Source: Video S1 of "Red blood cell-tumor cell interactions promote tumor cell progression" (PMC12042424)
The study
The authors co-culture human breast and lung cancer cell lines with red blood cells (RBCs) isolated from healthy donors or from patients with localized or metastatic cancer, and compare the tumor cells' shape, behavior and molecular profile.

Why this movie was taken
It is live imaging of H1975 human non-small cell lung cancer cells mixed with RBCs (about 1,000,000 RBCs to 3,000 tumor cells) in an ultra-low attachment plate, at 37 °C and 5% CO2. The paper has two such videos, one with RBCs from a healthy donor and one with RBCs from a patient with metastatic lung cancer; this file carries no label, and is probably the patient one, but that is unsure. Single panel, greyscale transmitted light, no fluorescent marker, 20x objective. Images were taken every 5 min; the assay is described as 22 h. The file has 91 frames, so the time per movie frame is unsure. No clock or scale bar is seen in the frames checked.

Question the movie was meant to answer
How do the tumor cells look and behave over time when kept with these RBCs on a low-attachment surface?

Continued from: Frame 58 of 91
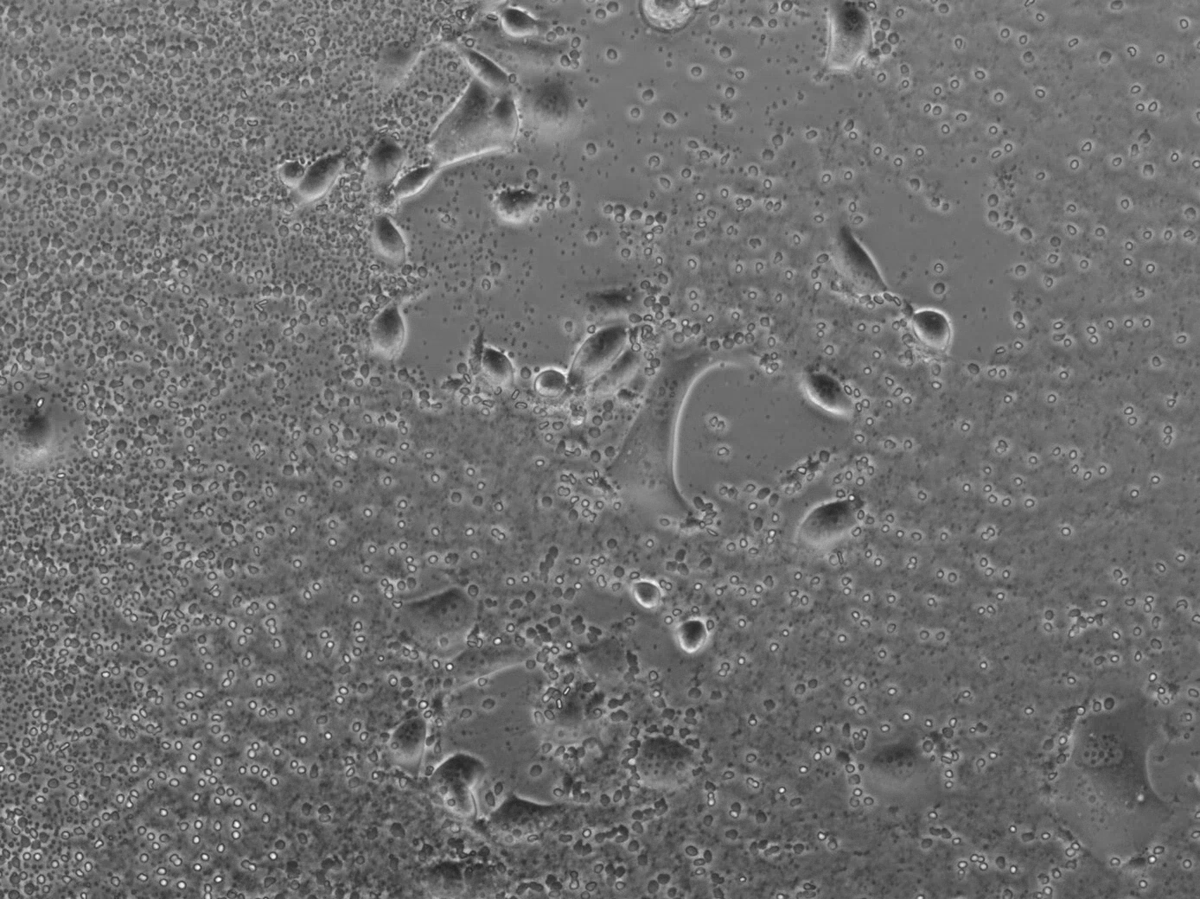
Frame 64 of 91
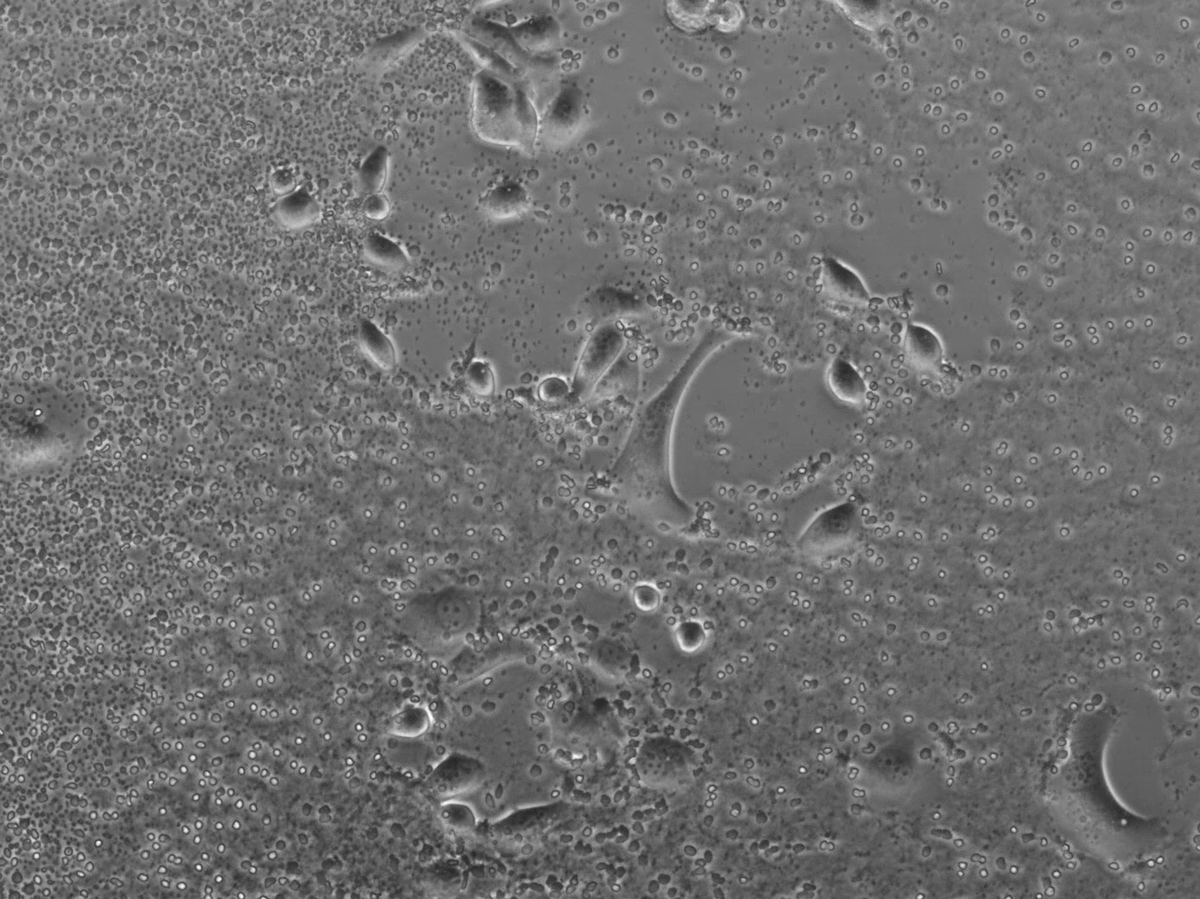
The tumor cells are losing the links that tied their groups together, and each break sets off recoil nearby. The short spindle joining the rosette to the chain snaps back into a small sphere beside the uppermost chain cell. Only afterwards does the triangular rosette cell lose its stretched corner, shortening into a block. This order fits stored actomyosin tension being shifted onto the remaining holds. The chain's outer neighbor also drops its tip and rounds.

The large sparse-edge cell shows a slower failure: its smooth gap grows steadily and it shrinks from a broad sheet to a crescent. The doublet's larger partner narrows into an hourglass but keeps its end holds, while the detached smaller partner releases its inner tip late.

Loss of grip is still not universal. The snapped sparse-side cell tapers again as its wedge-shaped mate shortens, and one lower-group cell is thin enough to reveal likely nucleoli. The two blurred rosette cells are clearer, one now a flat spindle, so my suggestion that they were lifting off is weakened.

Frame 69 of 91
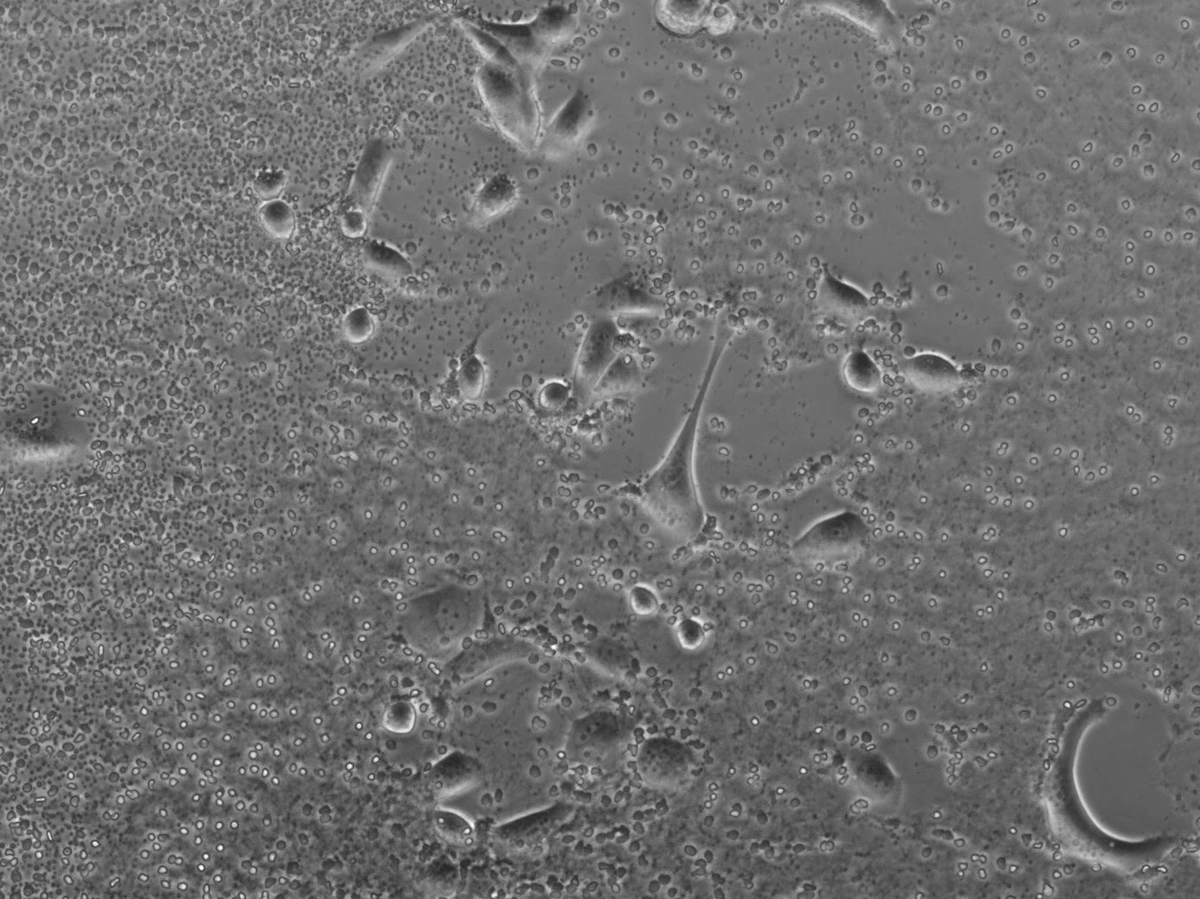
The strained tumor cells are shifting their bulk toward the grips that still hold. The doublet's larger partner goes from hourglass to a compact body braced by lower corners with red cells clumped beside them, and its upper part thins frame by frame into a long tail that has not let go. This gradual drawing-in fits actomyosin contraction, perhaps with the film yielding, rather than sudden anchor failure.

The large sparse-edge cell behaves similarly: its gap keeps opening and its body narrows into a thin, deeply curved band held at both ends. Sudden loss still occurs: the outer chain spindle that had dropped its tip becomes a sphere within about one frame.

Elsewhere attachment is rebuilt. The uppermost chain cell lengthens into a flat bar, with the small sphere at its lower end still round. The snapped sparse-side cell swings outward and tapers along a new axis near the doublet's rounded smaller partner. In the lower group, the cell with likely nucleoli stays flat while a nearby cell rounds further.

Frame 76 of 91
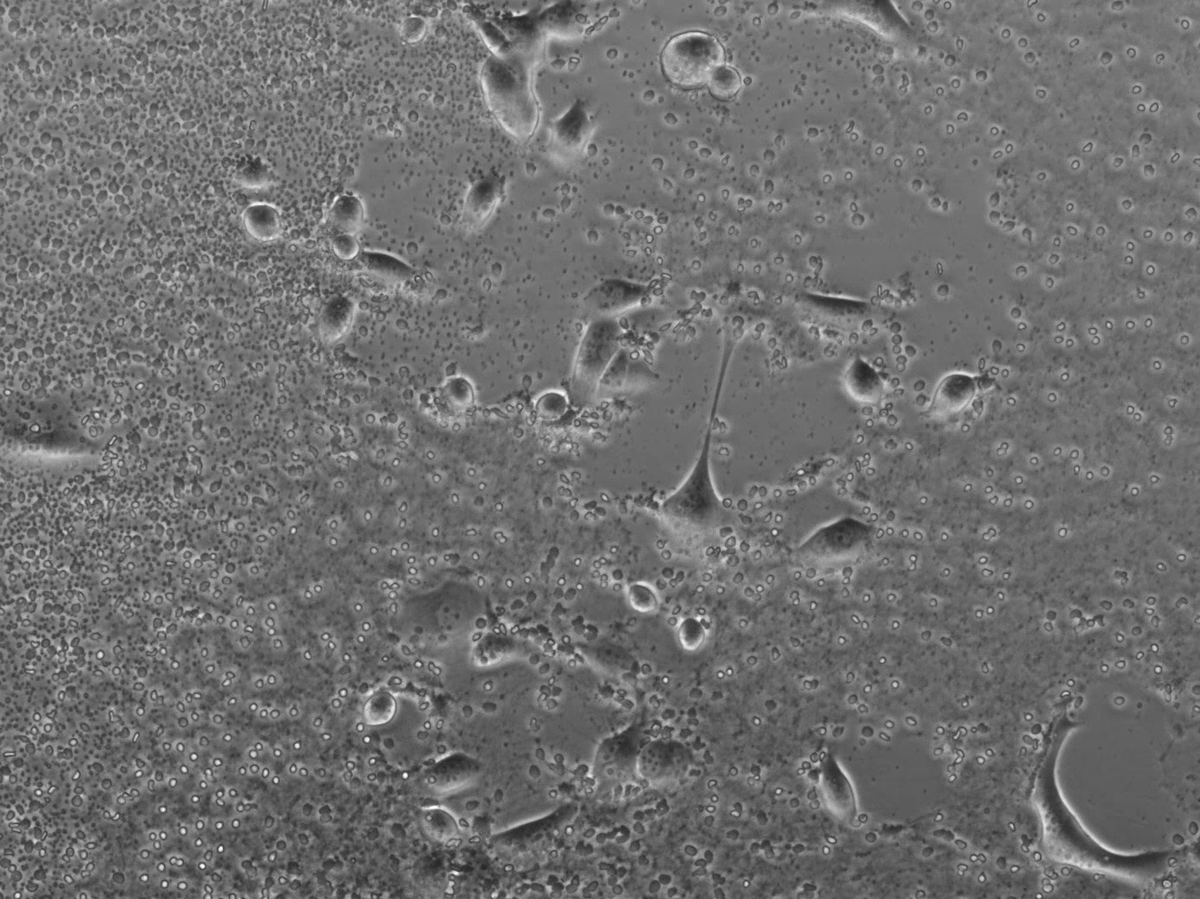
The tumor cells are still transferring load from failing holds to surviving ones. The doublet's larger partner pulls its upper body down until the tail is little more than a thread, yet the thread stays attached; below, a pale skirt widens over the red cell layer. This fits cytoplasm moving toward stronger grip, leaving something like a retraction fiber.

Weaker holds fail abruptly. In the rosette, the outer spindle shortens and then rounds up; soon afterwards the broad cell and its lower neighbor lose their shared tip, so the second break may follow from redistributed tension. The uppermost chain cell first tapers, then collapses into a sphere, and an arched lower-group cell shortens just as suddenly. The lone chain-end spindle and the snapped sparse-side cell also round up.

Meanwhile the large sparse-edge cell's crescent becomes an angular, tented band, and a cell above the lower edge narrows along a growing gap. A sphere beneath the chain tapers again. The large sphere re-entering view with a smaller one beside it is probably the giant cell and its rider, both now round.

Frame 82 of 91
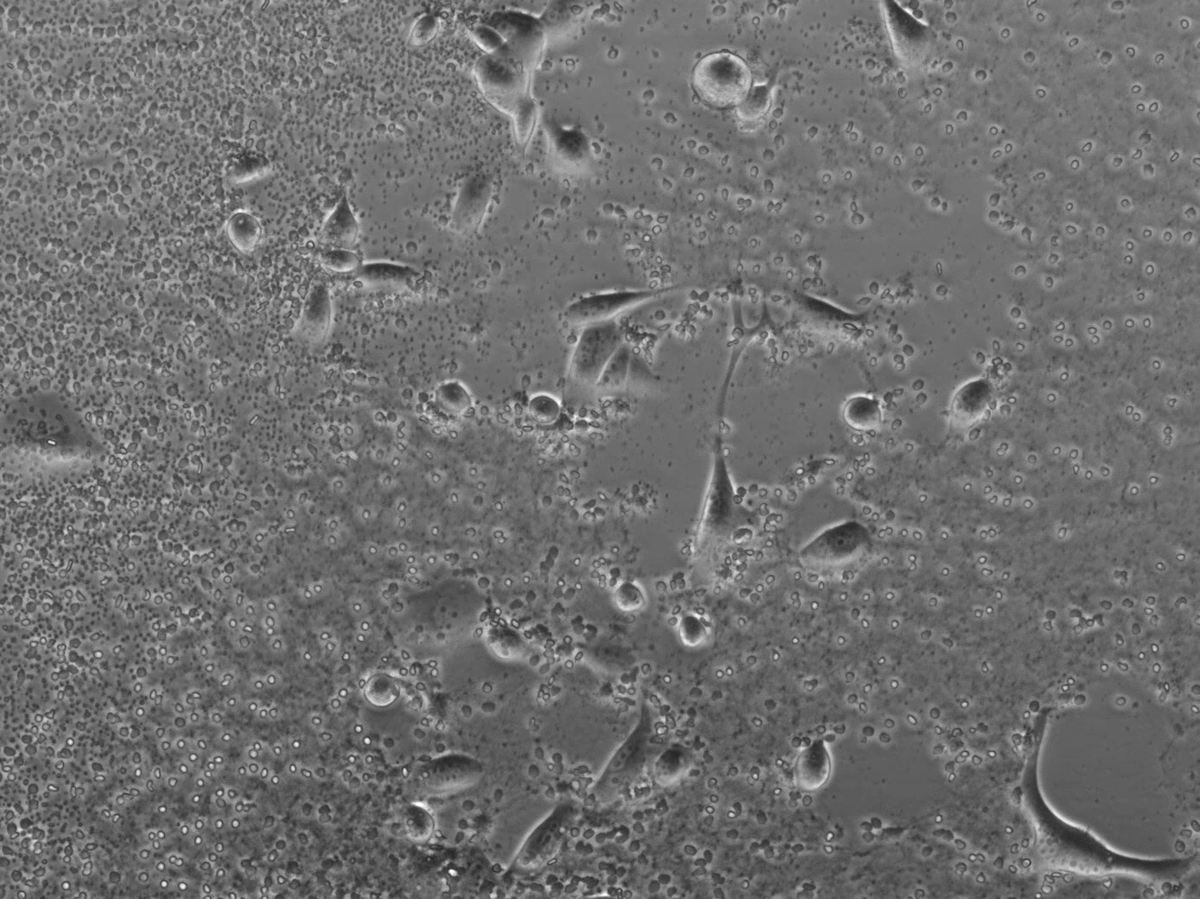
The tumor cells' balance of grip is reversing, and the long tail is proving to be a load-bearing process. The doublet's larger partner loses its lower corners almost at once, and its triangular body collapses into a narrow spindle in line with the tail while the pale skirt shrinks. The tail's far end then widens and splits into prongs among the red cells, so I would no longer call it a passive retraction fiber; the prongs could be new protrusions or anchored strands being exposed. A flanking cell steadily lengthens toward the same site, which suggests a shared strong hold, probably in the red cell-bearing film.

Elsewhere, the cell beside the lower gap abruptly drops its lower tip and recoils upward. In the dense red cell layer, a rounded cell gains a point, its small spherical neighbor flattens and another tapers, so grip is again being rebuilt. One lower-group cell draws into a spindle as its neighbor contracts. The probable giant cell stays round, but its rider loses its spherical shape, possibly beginning to spread. The sparse-edge band remains tented.

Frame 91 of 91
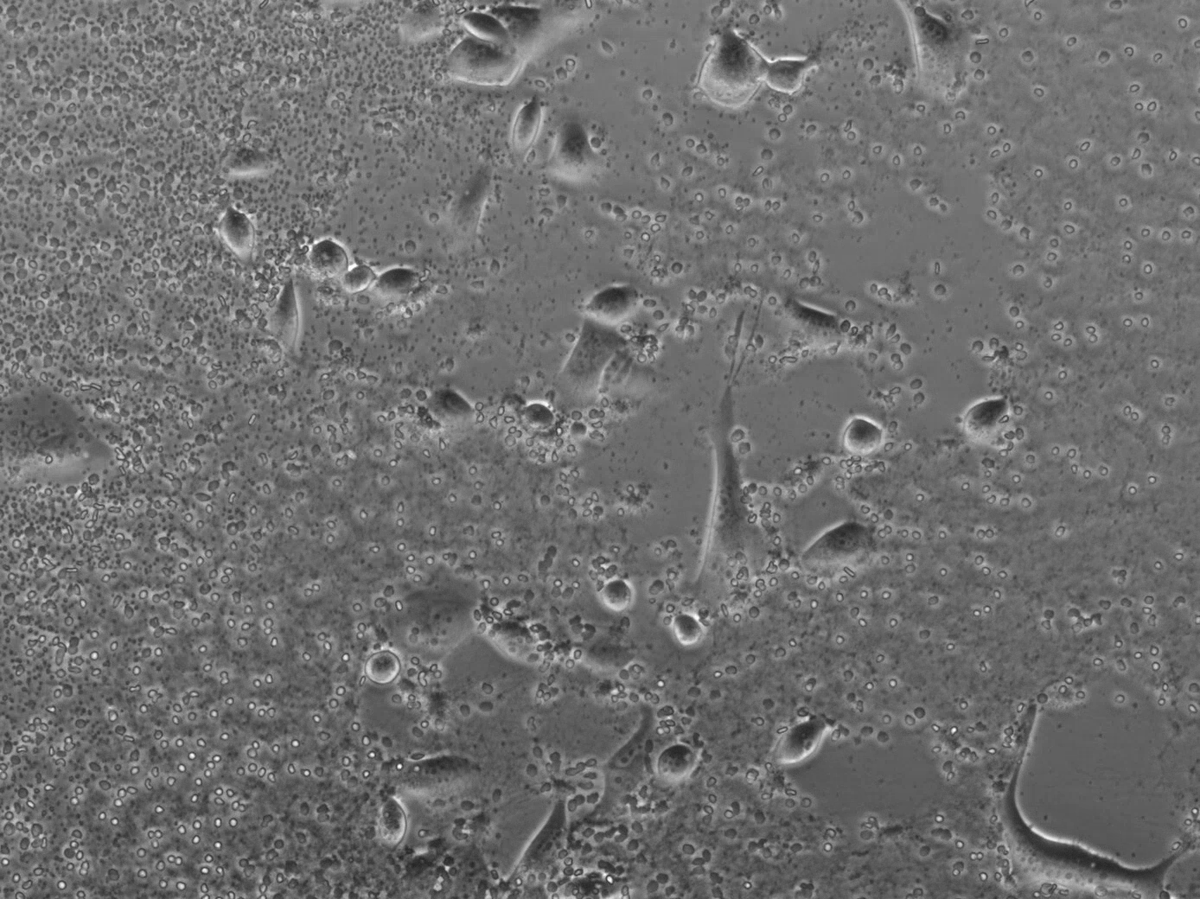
The tumor cells end still trading grip for tension, not settling into either spheroids or a stable sheet. The doublet's larger partner moves its bulk up into the tail, which thickens as the body slims, while the prongs narrow into straight strands. This favors taut, anchored strands over new protrusions. A side point toward a neighbor appears briefly, then is lost. The flanking cell soon drops its tip and later rounds, weakening my idea of a shared strong hold.

In the dense red cell layer, the pointed cell rounds at once; late on, its link to the lower spindle breaks and the small neighbor becomes spherical. The rosette also loses its lowest spindle late. Re-gripping continues: the giant cell's rider gains corners, then the giant itself abruptly turns angular, and the cell beside the lower gap tapers anew.

No clear division or durable compaction was seen. Without a matched control, the movie cannot assign this attachment to red cells or donor status.

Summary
H1975 cells normally grip through integrins and spread under actomyosin tension; without grip they round up. Frame spacing is unsure: 91 frames span about 7.5 h at 5 min each, or 22 h if the whole assay is shown.

In frames 1-12, the tumor cells were spheres drifting among red cells, forming mostly reversible contacts, while thousands of dots about 3 µm wide, probably platelets, settled between them. From about frame 13, near the lower edge, the dots flattened into a mottled carpet that crossed most of the field by about frame 24 but stalled in the densest red cell layer. Red cells in it became narrow or bright-centered and nearly stopped moving. Tumor cells spread behind its edge, the first by frame 16, many by 24; they drew out points by 26 and were polarized by 36. They were probably gripping platelet proteins or fibrin, neither of which is labelled.

From frame 40, pulling exceeded some holds. Tails recoiled, smooth gaps nearly free of red cells opened, and groups pulled apart. Until frame 91, cells alternated between spreading, stretching, snapping round and gripping again. Tension probably shifted from failed holds to surviving ones, as in the doublet's larger partner and the tented sparse-edge cell.

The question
The movie answers this partly. It shows the behavior clearly: tumor cells begin round and loosely grouped (frames 1-12), attach and flatten (from 15-16), become spindle-shaped or polygonal (26-36), and then pull, tear free and re-grip (40-91). They build no durable compacted spheroid, and I saw no widespread lysis. No division was clear: one chain cell gained a straight cleft (frames 25-26), but two separate daughters never appeared. Attachment stays uneven, with spheres still present in frame 91.

It does not show why. In the paper's other movie, which shows 97 time points twice at different focus, the few tumor cells stay essentially round and no carpet forms. Its red cells also come to rest, so a still red cell layer is not enough for spreading. But it has almost no small dots, fewer tumor cells and an unstated donor, so it is not a matched control. Attachment here cannot be assigned to red cells, platelets, carried-over plasma, plate coating or donor status. Elongation alone does not establish epithelial-mesenchymal transition, and some cells leave view.

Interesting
1. The dots flatten as a moving front, and tumor spreading follows it (frames 13-24). I am confident of the order, moderately confident that the dots are platelets, and unsure of the trigger. Tumor tissue factor can drive thrombin, platelet activation and fibrin (PMC8085416). Against a simple rule, the lone cell in the dense layer flattened while many dots near it stayed separate. Test with a CD41 label, labelled fibrinogen, platelet-depleted red cells, thrombin inhibition, and tumor cells or red cells alone.

2. Smooth gaps widen beside contracting cells (frames 40-91), suggesting that traction tears or peels the carpet. I am fairly confident that tension is involved, less so about how the carpet fails. Platelets themselves also contract and could add to the pull. Test with blebbistatin, laser cutting, embedded beads, and imaging of matrix and plate coating.

3. A small sphere rides on the giant cell (frame 36), later appears beside it, and gains corners by 91. It may be a viable cell kept round by lacking grip, rather than one being engulfed. Confidence is moderate: the giant cell stays at least partly in view, but its rider is hidden for several frames around 50. Test with two-color labelling, a viability dye and confocal tracking.

